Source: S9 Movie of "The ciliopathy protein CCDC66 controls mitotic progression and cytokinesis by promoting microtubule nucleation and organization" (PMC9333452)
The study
The authors ask what CCDC66, a microtubule-associated protein linked to ciliopathies and previously studied in primary cilium formation, does in dividing human cells. They lower its level with siRNA and follow individual cells by time-lapse confocal imaging.

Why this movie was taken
It is one of a set following single cells through division after control or CCDC66 siRNA. This one shows human osteosarcoma U2OS cells stably expressing the chromosome marker mCherry-H2B (red) and transfected with CCDC66 siRNA; imaging began about 48 h after transfection. There is a single panel, a small field. The dim grey background is not explained in the caption and may be transmitted light; the small white dots are not explained either. Leica SP8 confocal, 20x objective, 37°C, one image every 6 min. The caption gives 16 h of imaging (the main text says 12 h), but this file has 51 frames, so it is probably an excerpt; no clock is printed. Scale bar 5 µm.

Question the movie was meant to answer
How do the chromosomes and the cell behave over time in a cell treated with CCDC66 siRNA, and what is the outcome?

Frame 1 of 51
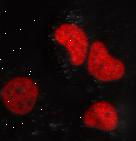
All four U2OS cells' nuclei in view are in interphase: mCherry-H2B, built into nucleosomes, fills each nucleus diffusely with smooth edges, and no condensed chromosomes are visible. Darker patches, clearest in the round, dimmer nucleus, are probably nucleoli, where chromatin is sparse.

When such a cell enters mitosis, its chromatin should condense, the nuclear envelope break down, and spindle microtubules capture the kinetochores and align the chromosomes on a metaphase plate. The spindle checkpoint delays anaphase until kinetochores are attached; the sister chromatids then separate and cytokinesis divides the cytoplasm. Because CCDC66 binds microtubules, its depletion could disturb spindle assembly, chromosome alignment or cytokinesis. H2B will report condensation, alignment and segregation, but not the spindle, and cell edges are barely visible, so failed cytokinesis would have to be inferred from the nuclei.

Three nuclei are already bent, indented or lobed. The two lying side by side, similar in size and brightness, could be sister nuclei, two nuclei in one cell, or simply neighbours. After about 48 h of siRNA, some cells may have been through a faulty division, but U2OS cells are aneuploid and often have irregular nuclei anyway, so shape alone cannot be blamed on CCDC66 loss, especially without a control in this panel.

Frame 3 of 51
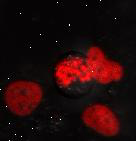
The bent nucleus has entered mitosis. Within about 6 min its chromatin became brighter and mottled as the nucleus drew in. By 12 min H2B resolves into thick strands and clumps with dark gaps and a ragged outline, as condensin packs the chromatin into chromosomes. The smooth nuclear border is gone, so the envelope has probably just broken down, placing the cell in late prophase or early prometaphase. The cell has also rounded up: a circular rim now surrounds the chromosomes, consistent with loosened adhesions and a stiffening actomyosin cortex, which gives the spindle room.

The adjacent lobed nucleus stays diffuse and now overlaps the mitotic cell's edge. Because nuclei sharing cytoplasm usually enter mitosis together, these two are probably in separate cells, making a binucleate cell less likely.

CCDC66 siRNA has thus not blocked mitotic entry here. Unaligned chromosomes are normal this early, so they show no defect yet; the test is whether they form a plate.

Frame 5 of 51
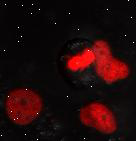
The mitotic cell has gathered its chromosomes into a plate, so CCDC66 siRNA has not stopped this cell from building a spindle that can move them. By 18 min the spread-out strands had drawn into a compact, ragged mass with projecting arms, typical of prometaphase. By 24 min H2B forms a dense bar across the rounded cell, with chromosome-free cytoplasm on both sides. Opposing kinetochore pulls and outward pushes on chromosome arms probably drove this, and the unseen spindle should lie perpendicular to the bar.

Alignment took only about 12 min, with no obvious straggler. The bar is thick and slightly kinked, perhaps because the plate is still tightening or is tilted. Small misaligned chromosomes could be missed at this resolution, and a plate does not prove that every kinetochore is correctly attached. The time to anaphase will show whether the checkpoint is satisfied.

The lobed neighbour stays in interphase, further supporting separate cells.

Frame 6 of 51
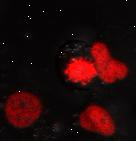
The mitotic cell has not entered anaphase. In 6 min its bar has become one broad, ragged mass, with H2B-labelled arms or chromosomes projecting around the edge and no gap that would mark separating sister chromatids.

The likeliest explanation is that the spindle has rotated. A metaphase plate is a disc, so it looks like a bar edge-on and like a rosette when its axis tips toward the viewer; the mass is about as wide as the bar was long, which fits. Dynein at the cortex pulling on astral microtubules normally turns the spindle, and weakened astral microtubules or cortical anchoring after CCDC66 loss could leave it mobile, though control spindles also rock.

Alternatively, the plate has loosened and chromosomes have scattered because attachments failed. One view cannot separate these, so the bar at 24 min may not have been a stable alignment. A returning bar would favour rotation. The neighbours remain in interphase.

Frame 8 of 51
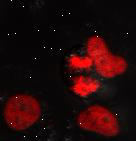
The mitotic cell has entered anaphase, so the spindle checkpoint has presumably been satisfied. At 36 min its chromosomes were still one broad, ragged mass, slightly flattened, with a small projection at one side; by 42 min they form two well-separated sets. In human cells, loss of checkpoint signalling frees APC/C-Cdc20 to destroy securin, letting separase cut the cohesin that joins sister chromatids, and spindle forces pull them apart.

Envelope breakdown to anaphase took between about 24 and 36 min, within the usual range for human cells, so this CCDC66 siRNA cell shows no long mitotic delay. Tilting of an aligned plate now seems likelier than wholesale scattering, although no clear bar returned beforehand.

The sets differ: one is a compact bar, while the other is ragged, with arms reaching toward the midzone. Lagging chromatids or trailing arms could cause this, as could a tilted set. Faint H2B haze lies between them, but no continuous chromatin bridge is resolved. Cytokinesis is not yet evident, and the neighbours remain in interphase.

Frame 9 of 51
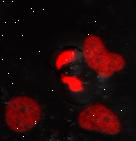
The dividing cell has moved into late anaphase or early telophase, and both sister chromatid sets have tightened into dense, smooth-edged masses. The ragged lower set has lost the arms that reached toward the midzone, so those were probably trailing arms or a tilted view. No lagging chromosome or continuous H2B bridge is resolved. In other human cells, chromosomes cluster at anaphase exit as Cdk1 activity falls and Ki-67 stops keeping them apart, letting one envelope form around each set; that probably underlies this compaction.

The sets are hardly farther apart than 6 min ago, so most separation was over by 42 min. They have swung out of parallel, with their ends closer on the side away from the lobed neighbour, and the upper set curves along the cell edge. Spindle bending, uneven cortical pulling or one-sided furrowing could do this; H2B cannot say which, or whether CCDC66 loss contributes.

No furrow is clear, so cytokinesis remains untested. The neighbours stay in interphase.

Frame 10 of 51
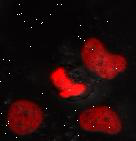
The dividing cell has lost the separation between its two chromatid sets: within 6 min they have come back together into one bent, three-lobed mass. The set farther from the lower neighbours moved most, while the interphase nuclei barely shifted, so this is not field drift. The sets meet on the side where they had already been tilting together, leaving clear cytoplasm toward the lobed neighbour.

In other cells, the central spindle and then the furrow keep sister sets apart. A weak or bent midzone, perhaps from CCDC66 loss, could have let them collapse together, which would threaten cytokinesis. Alternatively, the division axis may have tipped toward the viewer, so that the sets partly overlap in projection; in ASPM-depleted U2OS cells, one division with the spindle perpendicular to the dish ended in a binucleate cell (PMC2988714). The mass covers nearly the same area as the two separate sets did, so they probably lie mostly side by side, unless both also turned face-on. No furrow is visible to settle this.

The chromatin remains dense and bright, with no sign of decondensation, so nuclear rebuilding has not visibly begun. Resolution into two nuclei, one misshapen nucleus or a new plate would discriminate.

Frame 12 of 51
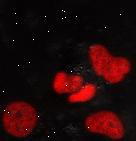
The dividing cell is leaving mitosis and rebuilding its nuclei. At 60 min its single mass resolves into two bright lobes joined by a dimmer middle one. By 66 min the dim part and one bright lobe form a broad, notched body with fainter, more spread H2B, while the other bright lobe stays a compact bar, separated by a thin dark cleft. Falling Cdk1 activity probably lets the chromatin loosen and envelopes re-form. No new plate appeared, which supports a true anaphase followed by close contact of the two sets, with at most partial overlap.

The unequal compaction may mean that one set decondenses sooner, or only that the bar is edge-on. The dim region could also be a third chromatin mass, so a multipolar or uneven split is not excluded.

The sets remain almost touching about 24 min after separation, with no furrow resolved. That raises the possibility of a binucleate cell, but daughters can also lie close together. The neighbours stay in interphase.

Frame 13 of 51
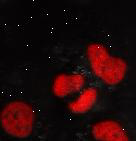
The dividing cell is still rebuilding its nuclei, and its two chromatin bodies are now more clearly separate. The compact bar has broadened into a bean-shaped body with softer, less uniformly bright H2B, as expected if its chromatin is loosening and the re-formed envelope is importing protein and swelling. This lag behind its sister fits a difference in timing or tilt better than a lasting difference in compaction.

The other body's two lobes have become more alike in brightness, though one is still brighter, and H2B runs continuously between them in one notched shape. A bilobed nucleus is therefore likelier than a separate third mass, though a multipolar split is not excluded.

The dark cleft has widened, mainly because the bean-shaped nucleus moved away from its sister. Respreading daughter cells often pull their nuclei apart this way, but two nuclei can also shift within one cytoplasm; with no furrow or cell border resolved, cytokinesis remains undecided. The lower interphase neighbour moved off in a similar direction, probably by migrating or being pushed.

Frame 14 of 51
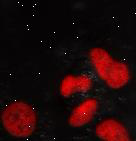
The two new nuclei are moving apart quickly while they continue to re-form. In 6 min the bean-shaped one has travelled away from its sister, which itself shifted toward the lobed neighbour, and the narrow cleft is now a broad chromatin-free gap. The interphase neighbours moved little, so this is not field drift. Daughter cells respreading and crawling apart after furrowing would explain it, making successful cytokinesis somewhat likelier. No cell border is resolved, however, and motors can also separate two nuclei in one cytoplasm.

The travelling nucleus has filled out from a bean into an oval with dimmer, softer H2B at one end, consistent with further decondensation and swelling. No H2B bridge to its sister is resolved.

The sister's waist has deepened, with one lobe still slightly brighter. Chromatin still joins the lobes, favouring one misshapen nucleus, but two touching masses from an uneven or multipolar split remain possible.

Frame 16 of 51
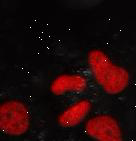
The daughter nuclei are still rebuilding, and the notched one is becoming more clearly a single nucleus. Over 12 min its waist filled out and its bright and dim lobes blended into one bean-shaped body, though one end is still slightly brighter. As chromatin decondenses inside a re-formed envelope, nuclear import probably swells the nucleus and smooths out its folds. This makes two touching chromatin masses from a multipolar split less likely, though H2B does not show the envelope itself. The oval sister also has softer, more even H2B, and no separate micronucleus is resolved near either nucleus.

The rapid parting has nearly stopped. Both daughters moved the same way, keeping almost the same gap, and the round and lower neighbours shifted similarly, while the lobed neighbour moved less. Collective cell movement or some field drift therefore explains this motion better than daughters crawling apart. With no H2B bridge or cell border resolved between them, two separate daughters and one binucleate cell both remain possible.

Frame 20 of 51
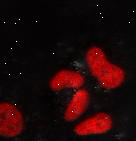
The two daughter nuclei have settled into early interphase form, and then the local cell arrangement shifted abruptly. For about 18 min the notched nucleus kept a continuous bean shape and the oval one stayed smooth. H2B is fairly even in both, with no bridge or separate micronucleus resolved, as expected once chromatin has decondensed inside re-formed envelopes.

Within the last 6 min the oval nucleus narrowed, turned more upright and swung one end almost against its sister. The lower neighbour moved inward at the same time, and its nucleus became slimmer, tapered and brighter, while the lobed neighbour changed little. This coupling suggests local forces, perhaps the neighbour's cell retracting and pressing on the daughter. Its chromatin is not clearly condensed and a nucleolus-like patch remains, so compression or tilt is likelier than mitotic entry, though early prophase is possible.

The renewed approach of the daughter nuclei weakens separation as evidence for completed cytokinesis, but it does not show a binucleate cell: with no border resolved, separate daughters can also pack together.

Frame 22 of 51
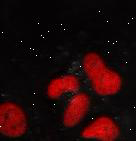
The daughter nuclei remain in interphase, and the oval one is filling out again. Over 12 min it has become wider and its H2B slightly dimmer, while the lower neighbour has backed away. Release from squeezing would explain this, though early G1 growth, with imported protein swelling the nucleus and spreading its chromatin, probably contributes.

The lower neighbour's nucleus has broadened around its nucleolus-like patch, leaving one bright, tapered end and no condensed chromosomes. That makes the early prophase considered in the last note unlikely and favours reversible deformation as its cell moves.

The notched daughter has curled further, its hollow facing its sister across faintly granular material. Its envelope may be bending around a centrosome and dense cytoplasm, but neither is labelled.

The daughters and the lobed neighbour shifted largely together, so some of this is collective movement or drift. The daughters stay close about 84 min after separation, with no border, H2B bridge or micronucleus resolved, leaving cytokinesis undecided.

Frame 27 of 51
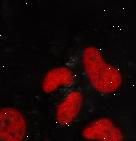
The daughter nuclei stay in early interphase as a neighbouring pair, about 114 min after they separated. Their H2B remains diffuse, with no micronucleus or bridge resolved. They lay almost in contact for about the first 12 min, then drew apart until a gap nearly half a nuclear width separated them. Over the whole 30 min both also shifted sideways away from the lobed neighbour, which did not follow, so drift cannot account for all of this motion. The shared shift hints at mechanical coupling, but the opening gap shows that it is loose.

The notched nucleus is now a smoother, more compact bean. A waist that briefly reappeared did not last, favouring one pliable nucleus, though touching lobes are not fully excluded. The oval daughter has gained a shallow hollow facing its sister, so both now curve around the faintly granular material. Two nuclei clustered around shared centrosomes in one cytoplasm could look like this, so a binucleate cell stays plausible. However, separate sisters still joined by a midbody, with centrosomes facing each other, would also fit. Without a resolved border, cytokinesis remains undecided.

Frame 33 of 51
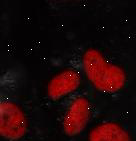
The daughter nuclei are maturing into ordinary-looking interphase nuclei. By about 150 min after separation, the notched one has lost most of its hollow and become a smooth ellipse, while the oval one has filled out and its shallow hollow has flattened. Nuclear import and a growing envelope and lamina probably round them out, although cell spreading or tilt could also alter their outlines. The persistence of one continuous body favours a single misshapen nucleus over two touching masses, and no micronucleus is resolved.

The pair reversed its earlier sideways movement, drifting back toward the nearly stationary lobed neighbour, while its gap widened further to about half a nuclear width. Their shared motion still fits loose coupling, within one cytoplasm or between adherent sisters. However, the wider gap and the loss of both hollows weaken the last note's argument for clustering around shared centrosomes. Granular material persists between them, but no cell border resolves the outcome of cytokinesis. The other nuclei remain in interphase; the lower neighbour's changing shape again looks like deformation rather than mitotic entry.

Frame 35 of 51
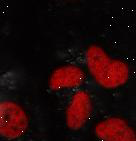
The daughter nuclei remain in interphase as a close pair about 162 min after separation, and cytoplasmic forces keep reshaping them. The formerly notched nucleus has rotated and flattened on the side facing its sister, while the oval one has tapered toward the gap, which has narrowed slightly. Small granules persist there, but no cell border is resolved. Pulling by cytoskeleton linked to the nuclear envelopes could explain this, whether the two share one cytoplasm or lie in adherent sister cells, so cytokinesis remains undecided. The lobed and lower neighbours shifted in roughly the same direction, so much of the displacement is collective movement or drift.

About midway, a bright, irregular H2B-positive fragment with refractile material appeared beside the oval nucleus, then was gone within 6 min. The nucleus was intact afterwards, so this was probably a floating remnant of a dead cell rather than a micronucleus, nuclear rupture or a new mitosis.

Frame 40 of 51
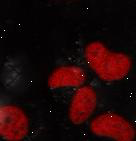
The two daughter nuclei stay in interphase and have packed closer, until the oval one almost touches its sister about 192 min after they separated. The oval nucleus kinked sharply around the middle of the interval, filled out into a smooth, broad ellipse within 6 min, and has kept that form. So fast a recovery fits a pliable nucleus released from local squeezing or cytoskeletal pull, rather than growth. A small dark patch near its far end may be a re-forming nucleolus.

The formerly notched sister has become dome-shaped, its underside slightly hollow over granular cytoplasm. This partly revives the idea of a shared centrosome region, but pressure from an adjoining cell would also indent it.

The lower neighbour has moved in toward the oval nucleus, so crowding probably contributes, while the lobed neighbour's distance and cleft are much as before. Lasting proximity keeps a binucleate cell plausible, yet without a visible border separate adherent sisters fit equally well. No micronucleus or new mitosis is resolved.

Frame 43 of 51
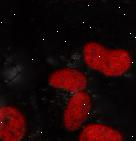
The daughter nuclei remain in interphase and stay pressed end to side, almost touching about 210 min after separation. The oval one lengthened and became slightly tapered within the first 6 min as its tip met its sister, and it has kept that form without becoming clearly narrower. The sister lost its dome shape and under-hollow, becoming a tapered ellipse. Both nuclei are therefore still pliable, probably being shaped by cytoskeletal pull and cell movement.

A thin dark line still separates them, so they have not fused; their contact could lie within one cytoplasm or across two apposed cell membranes. The lower neighbour slid along the oval nucleus and stayed about as close as before, while the lobed one drew back only slightly. Crowding therefore remains a possible reason for the contact, alongside a shared cytoplasm, and neither a binucleate cell nor adherent sisters is excluded.

The hollow's loss again weakens the shared-centrosome idea. The oval nucleus still has a darker patch toward its far end, fainter than before but consistent with a re-forming nucleolus.

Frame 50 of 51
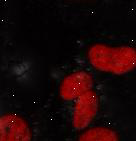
The daughter nuclei have stayed in contact and are now pressed together along a broader front, about 252 min after their chromatin separated. For the first 12 min or so, the formerly notched nucleus tapered toward its sister's tip. It then shortened, became domed and rotated, so the oval nucleus's end now sits in a shallow recess on its side. A faint boundary remains, so overlap or close apposition is likelier than fusion.

Lobed and round neighbours shifted in the same direction late on, so part of the movement is drift, but the daughters moved farther and stayed together. Sustained contact through repeated reshaping is easiest to explain by two nuclei in one cytoplasm, making failed cytokinesis, and so a binucleate cell, the favoured outcome. No furrow regression or cell border was resolved, however, so tightly adherent sisters remain possible.

After CCDC66 siRNA, this cell thus entered mitosis, separated its chromosomes without a long delay and rebuilt two nuclei. If division failed, the problem probably lay after anaphase onset, in the central spindle or furrow; one cell without a control cannot assign that to CCDC66 loss.

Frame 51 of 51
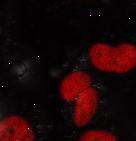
The daughter nuclei end the movie as two separate interphase nuclei, still tightly apposed about 258 min after their chromatin parted. In these last 6 min they barely moved, but a thin, H2B-poor line now runs along their whole contact. This argues against nuclear fusion and makes edge-to-edge contact likelier than the overlap suggested in the last note. The line could be cytoplasm between two envelopes in one cell or the membranes of two adherent cells, and the granules at its ends do not distinguish these. Two nuclei in one cytoplasm remain the favoured reading, because contact outlasted repeated reshaping, but failed cytokinesis is still inferred.

The lobed neighbour stays in interphase with diffuse H2B, and its cleft is no deeper than it was around the first hour. The cleft has become shallower and deeper again as the nucleus turned and bent, probably under cytoskeletal forces, without any mitosis. Its lobing was present from the start, so nuclear shape alone is a poor sign of faulty division after CCDC66 siRNA.

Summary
In mitosis, a cell condenses its chromatin, aligns chromosomes on a spindle, separates sister chromatids once the checkpoint is satisfied, and divides its cytoplasm. mCherry-H2B reports only the chromatin. One CCDC66 siRNA-treated U2OS cell went through the chromosome part of this here. Its chromatin condensed and the cell rounded by 12 min. H2B formed a bar at 24 min, then a broad, ragged mass at 30–36 min, probably a tilted plate. Two sets had separated by 42 min and tightened by 48 min. At 54 min they met in one mass, lying mostly side by side, then resolved into two decondensing nuclei by 66–72 min. These parted quickly at 78 min and smoothed into interphase forms by about 114 min. They then came almost into contact at 114–138 min, drew apart to about half a nuclear width by 168–192 min, and touched again from about 240 min until the end at 300 min. A thin H2B-poor line lay between them at the end, so they probably did not fuse. The neighbours showed no mitosis, although their nuclei moved and deformed.

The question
The movie answers the question partly. The chromosome part is fairly clear: the cell condensed its chromosomes (frame 3), gathered them (frame 5), separated them about 30 min after condensation was evident (frames 8–9), and rebuilt two nuclei (frames 12–16). There was no long mitotic arrest, and no persistent lagging chromosome, bridge or micronucleus was resolved. The outcome for the cell is less certain. The sets' return at frame 10 and the contact over the last hour favour failed cytokinesis and a binucleate cell. In the study's control movie, by contrast, a deep furrow is plain in the frame where the sets first part, and the daughters end about twice as far apart as they began. Cell outlines are much fainter here, however, and no furrow, regression or border was resolved. In the S6 movie of CCDC66 siRNA cells, another pair of daughters separated widely and then came close again, so proximity alone does not prove a shared cytoplasm. Adherent daughters remain possible, and one treated cell cannot assign any defect to CCDC66 loss.

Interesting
1. The separated chromatid sets swung out of parallel and came together again within about 12 min (frames 8–10). The joined mass covered nearly the same area as the two sets had, so they probably met side by side rather than stacking. A weak or bent midzone, or a tipping division axis, could do this. I am fairly sure of the motion, less of its cause. Z-stacks with labelled tubulin, PRC1 and membrane, in control, depleted and siRNA-resistant rescue cells, would test it.

2. One new nucleus began notched, with unequally bright lobes, and smoothed over about two hours (frames 12–33). Its envelope may have formed around a bent chromatid set and been rounded by nuclear import. I am fairly sure of the smoothing, but a multipolar or uneven split is not fully excluded. Lamin and centromere labels with 3D imaging would show it.

3. The lobed neighbour's cleft became shallower and then deeper again without mitosis, ending no deeper than around the first hour (frames 9–51). Cytoskeletal forces could be bending a pliable nucleus back and forth, although rotation may contribute. I am moderately sure. Lamin and actin or microtubule imaging, with LINC-complex disruption, in control and depleted cells would test this.

